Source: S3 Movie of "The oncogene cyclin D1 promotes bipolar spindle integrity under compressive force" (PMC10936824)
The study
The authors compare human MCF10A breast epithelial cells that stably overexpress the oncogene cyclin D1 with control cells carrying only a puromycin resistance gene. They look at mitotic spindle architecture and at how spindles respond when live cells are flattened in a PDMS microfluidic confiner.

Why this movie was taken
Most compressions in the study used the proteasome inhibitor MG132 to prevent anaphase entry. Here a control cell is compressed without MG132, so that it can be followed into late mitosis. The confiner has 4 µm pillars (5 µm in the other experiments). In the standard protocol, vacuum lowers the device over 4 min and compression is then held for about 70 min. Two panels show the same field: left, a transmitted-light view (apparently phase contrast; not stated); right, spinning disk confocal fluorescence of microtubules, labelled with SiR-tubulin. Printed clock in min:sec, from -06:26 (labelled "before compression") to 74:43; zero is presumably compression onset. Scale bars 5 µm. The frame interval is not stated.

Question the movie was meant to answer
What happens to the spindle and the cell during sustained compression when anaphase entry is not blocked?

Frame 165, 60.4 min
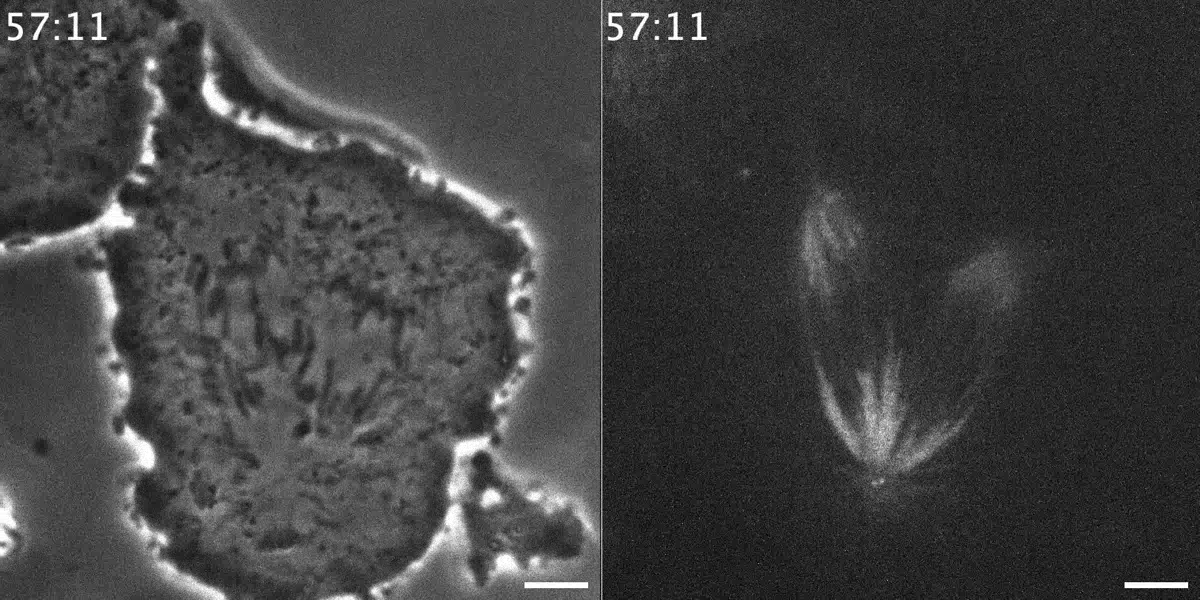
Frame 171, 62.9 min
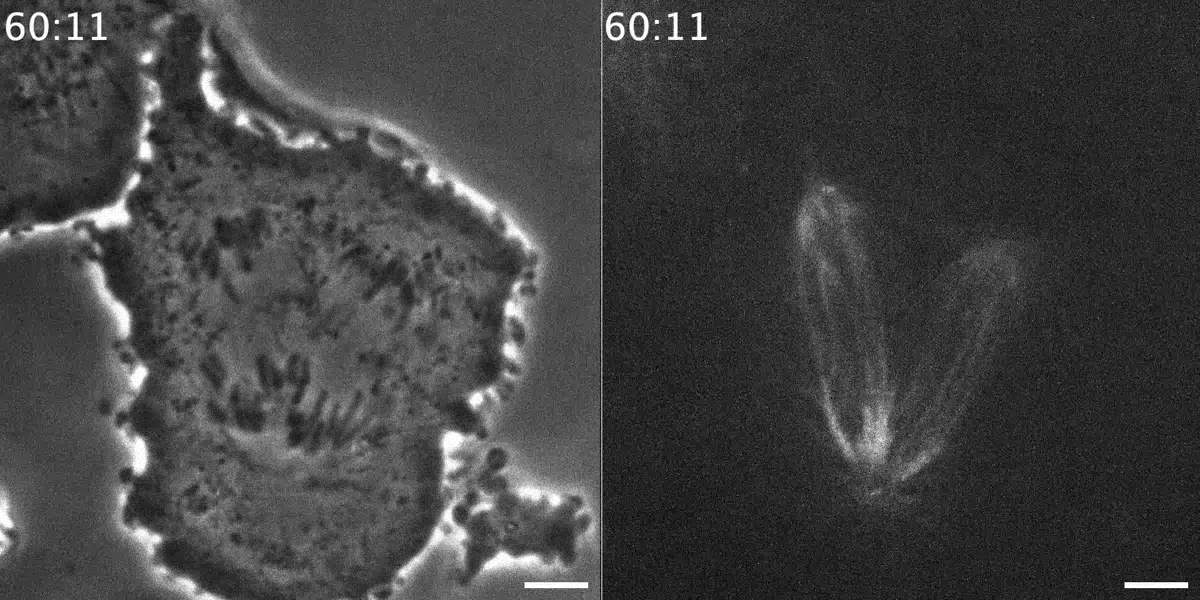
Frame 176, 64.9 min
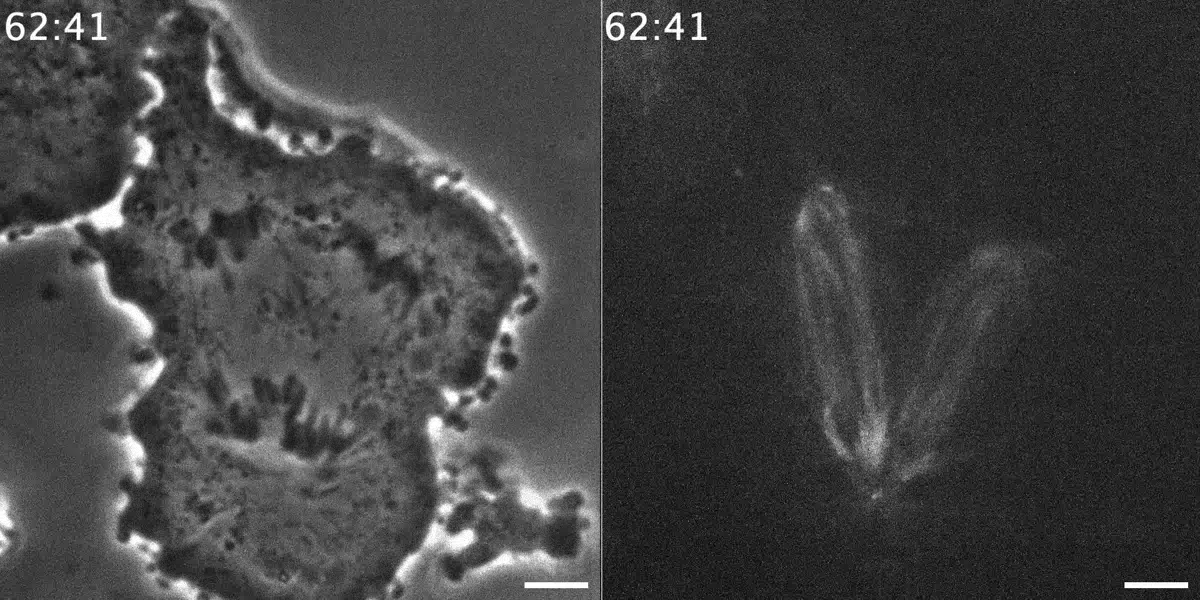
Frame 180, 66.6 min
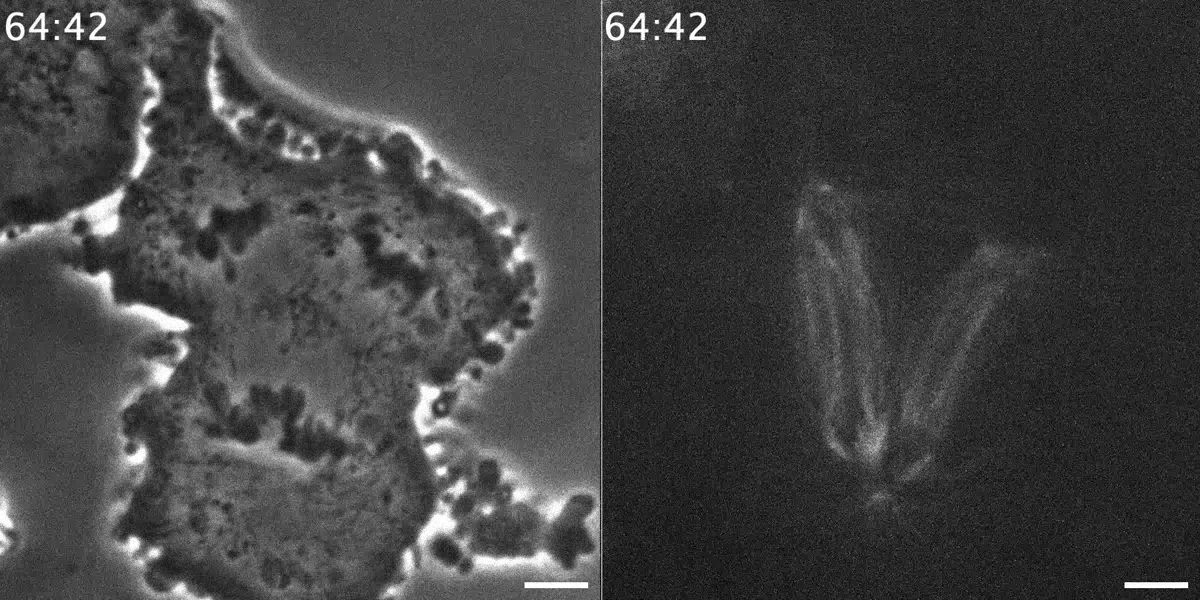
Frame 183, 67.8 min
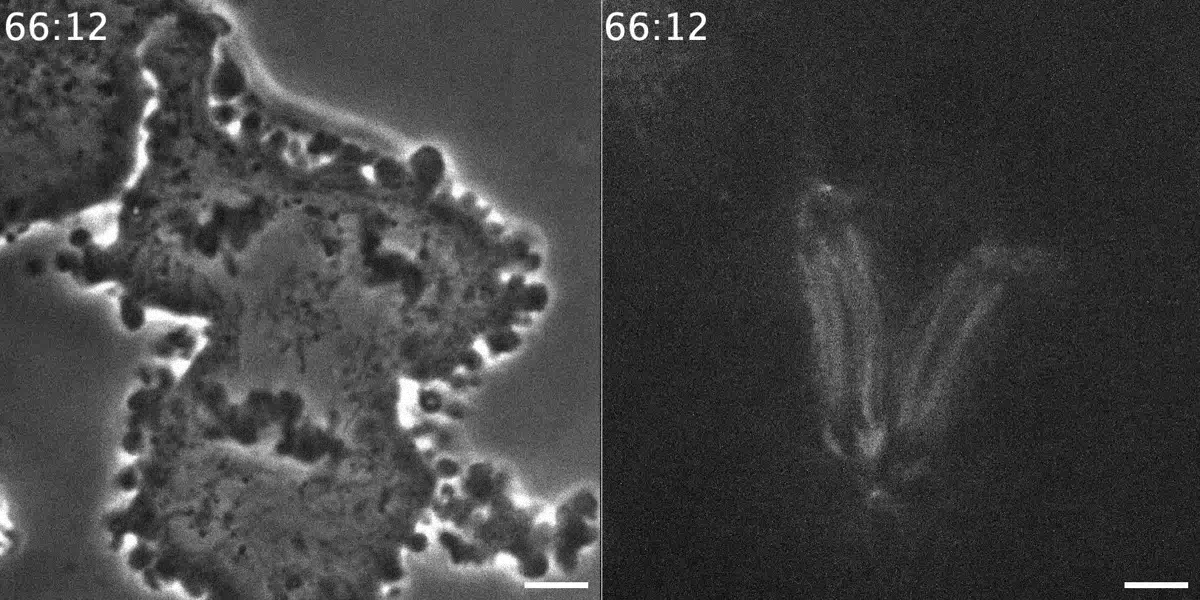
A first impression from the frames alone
A late pole split gives a three-armed anaphase that is cut as if it were bipolar. Seen: the plate forms on a bipolar spindle for over half an hour, one half then opens into two lobes, and at anaphase the focused pole collects one broad comb while each lobe collects a smaller cluster. One main furrow then separates the comb from both lobe sets. Known: in spindles that are multipolar from the start, sisters are usually dealt out in many combinations. Inference: because sisters were probably bioriented before the split, the focused pole may receive nearly one sister of each pair and the lobes share the other set. If the lobes stay in one daughter, a tripolar-looking division could give nearly balanced genomes, one of them in two nuclei. When the pole splits, before or after biorientation, may matter more than the number of poles.

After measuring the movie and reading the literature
Late-split spindle makes three sets, one main cut
In one squashed human breast cell, one end of the dividing spindle split in two after the chromosomes had lined up, the chromosomes moved apart into three sets, and the main cut separated the intact end from both split ends; the authors had already described most of this, and the film cannot show whether the sharing was balanced.

The test that the balance claim needs, DNA content and sister identity for each set, cannot be run on this film, and the best substitute did not settle it. The focused-pole share of phase darkness is 0.41-0.47 with local thresholds and 0.37-0.50 in most local-median settings, but 0.16-0.43 with a global threshold. The regions I drew were themselves 0.55 of the area. I therefore withdraw 'half and two quarters' as a measurement.

What is seen holds, in the one cell followed to anaphase (1 of 1). A plate is present on a bipolar spindle from the first compressed frames. The upper half opens into two lobes, with a cleft that appears around 40 min but fluctuates, after a gap at 20-27 min that partly recloses. At anaphase, about 55 min, sister arms part along two axes, from the focused pole towards each lobe. One comb and two smaller clusters result. Both interzones hold microtubule bundles; the space between the lobes is near cytoplasm level. The frames are genuine and unrepeated.

The main furrow separates the comb from both lobe sets and is about 2 um wide at the last frame, with the lobes still joined. Against 'cut as if bipolar', a notch is opening between the lobes, and the film ends. A dark strand crossing between the lobes at frames 169-171 means that exchange between them is not excluded.

The two other movies never reach anaphase. S1 shows a second control spindle splitting late with its plate in place; the cyclin D1 cell in S2 does not. That is one cell of each kind, by eye.

The best explanation is fracture of a pole after the chromosomes had aligned, with the intact pole as partner of both fragments. Alignment before fracture is seen; biorientation, a complete set at the focused pole, furrow placement by the central spindles and a two-cell outcome are inferred.

The source paper already prints this cell in Figure 3C, with three masses, no bundles between the fractured poles and a disrupted furrow between them, and its Discussion proposes two daughters with separate DNA masses. Near-random sharing is published for spindles multipolar at metaphase, and three-axis sharing for embryos. What remains new is a hypothesis: that fracture after biorientation keeps sharing nearly balanced. It needs DNA and centromere labels in early- and late-split cells, and hours of follow-up.

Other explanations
1. A three-way division with a delayed third furrow. For: a notch between the lobes by frames 192-200; the paper calls this furrow delayed and possibly incomplete. Against: no central spindle resolved there. Completed cleavage about 0.3; the film ends too early.
2. Unbalanced sharing. For: global thresholds give the focused set well under half. Against: local thresholds give 0.41-0.47, and lobe sets are intrinsically darker, which biases global thresholds against the comb. Not excluded, about 0.4.
3. A few chromatids shared or passed between the lobes. For: central fibres face the notch before anaphase; dark strand at 169-171. Against: from frame 172 only fine granular material. About 0.3.
4. Artefact of splicing, drift or focus for the topology. Against: distinct frames and agreement of phase and tubulin. Below 0.05.

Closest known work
Nearest: PMC10936824 (source, opened): the same cell, with three masses, no lobe-lobe central spindle, weak lobe-lobe furrow and predicted two daughters. What is left as new is only the untested idea about balance and timing.
PMC2289843 (opened): multipolar mitoses share chromatids near-randomly with frequent nondisjunction; differs in being multipolar at metaphase.
PMC5575028 (opened): tripolar human embryo mitosis with normal sister disjunction over all three axes; differs in axes and in the three daughters.
PMC3382600 (opened): confined HeLa cells give multi-daughter divisions, some daughters re-fusing; no spindle or set analysis in the passages read.
PMC2719800 (opened): 40-67% of CIN cells with multipolar segregation failed cytokinesis; there poles merge, the reverse order.
PMC5474744 (opened, targeted passages): mitotic delay gives centriole disengagement and acentriolar fragments.
PMC3149067 (abstract only): cohesion loss in long metaphase.

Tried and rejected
Half/quarter/quarter from phase darkness: claimed in my first draft, withdrawn after the region-area and global-threshold controls.
Automatic neck and bridge tracking: unreliable before frame 198.
Automatic spindle outline as a split detector: failed its own visible case.
Centrioles per pole: bright foci at the focused pole (17-31 times noise) and, from frame 167, the left pole (28-32), weak in the right lobe (7-13), but that lobe is soft-focused and a faint pair appears at frame 188; no claim.
The 20-27 min gap as fracture onset: partly recloses.
Cohesion fatigue: no scattering of the plate is seen before anaphase and arms part together, though single early-separated pairs would be missed.

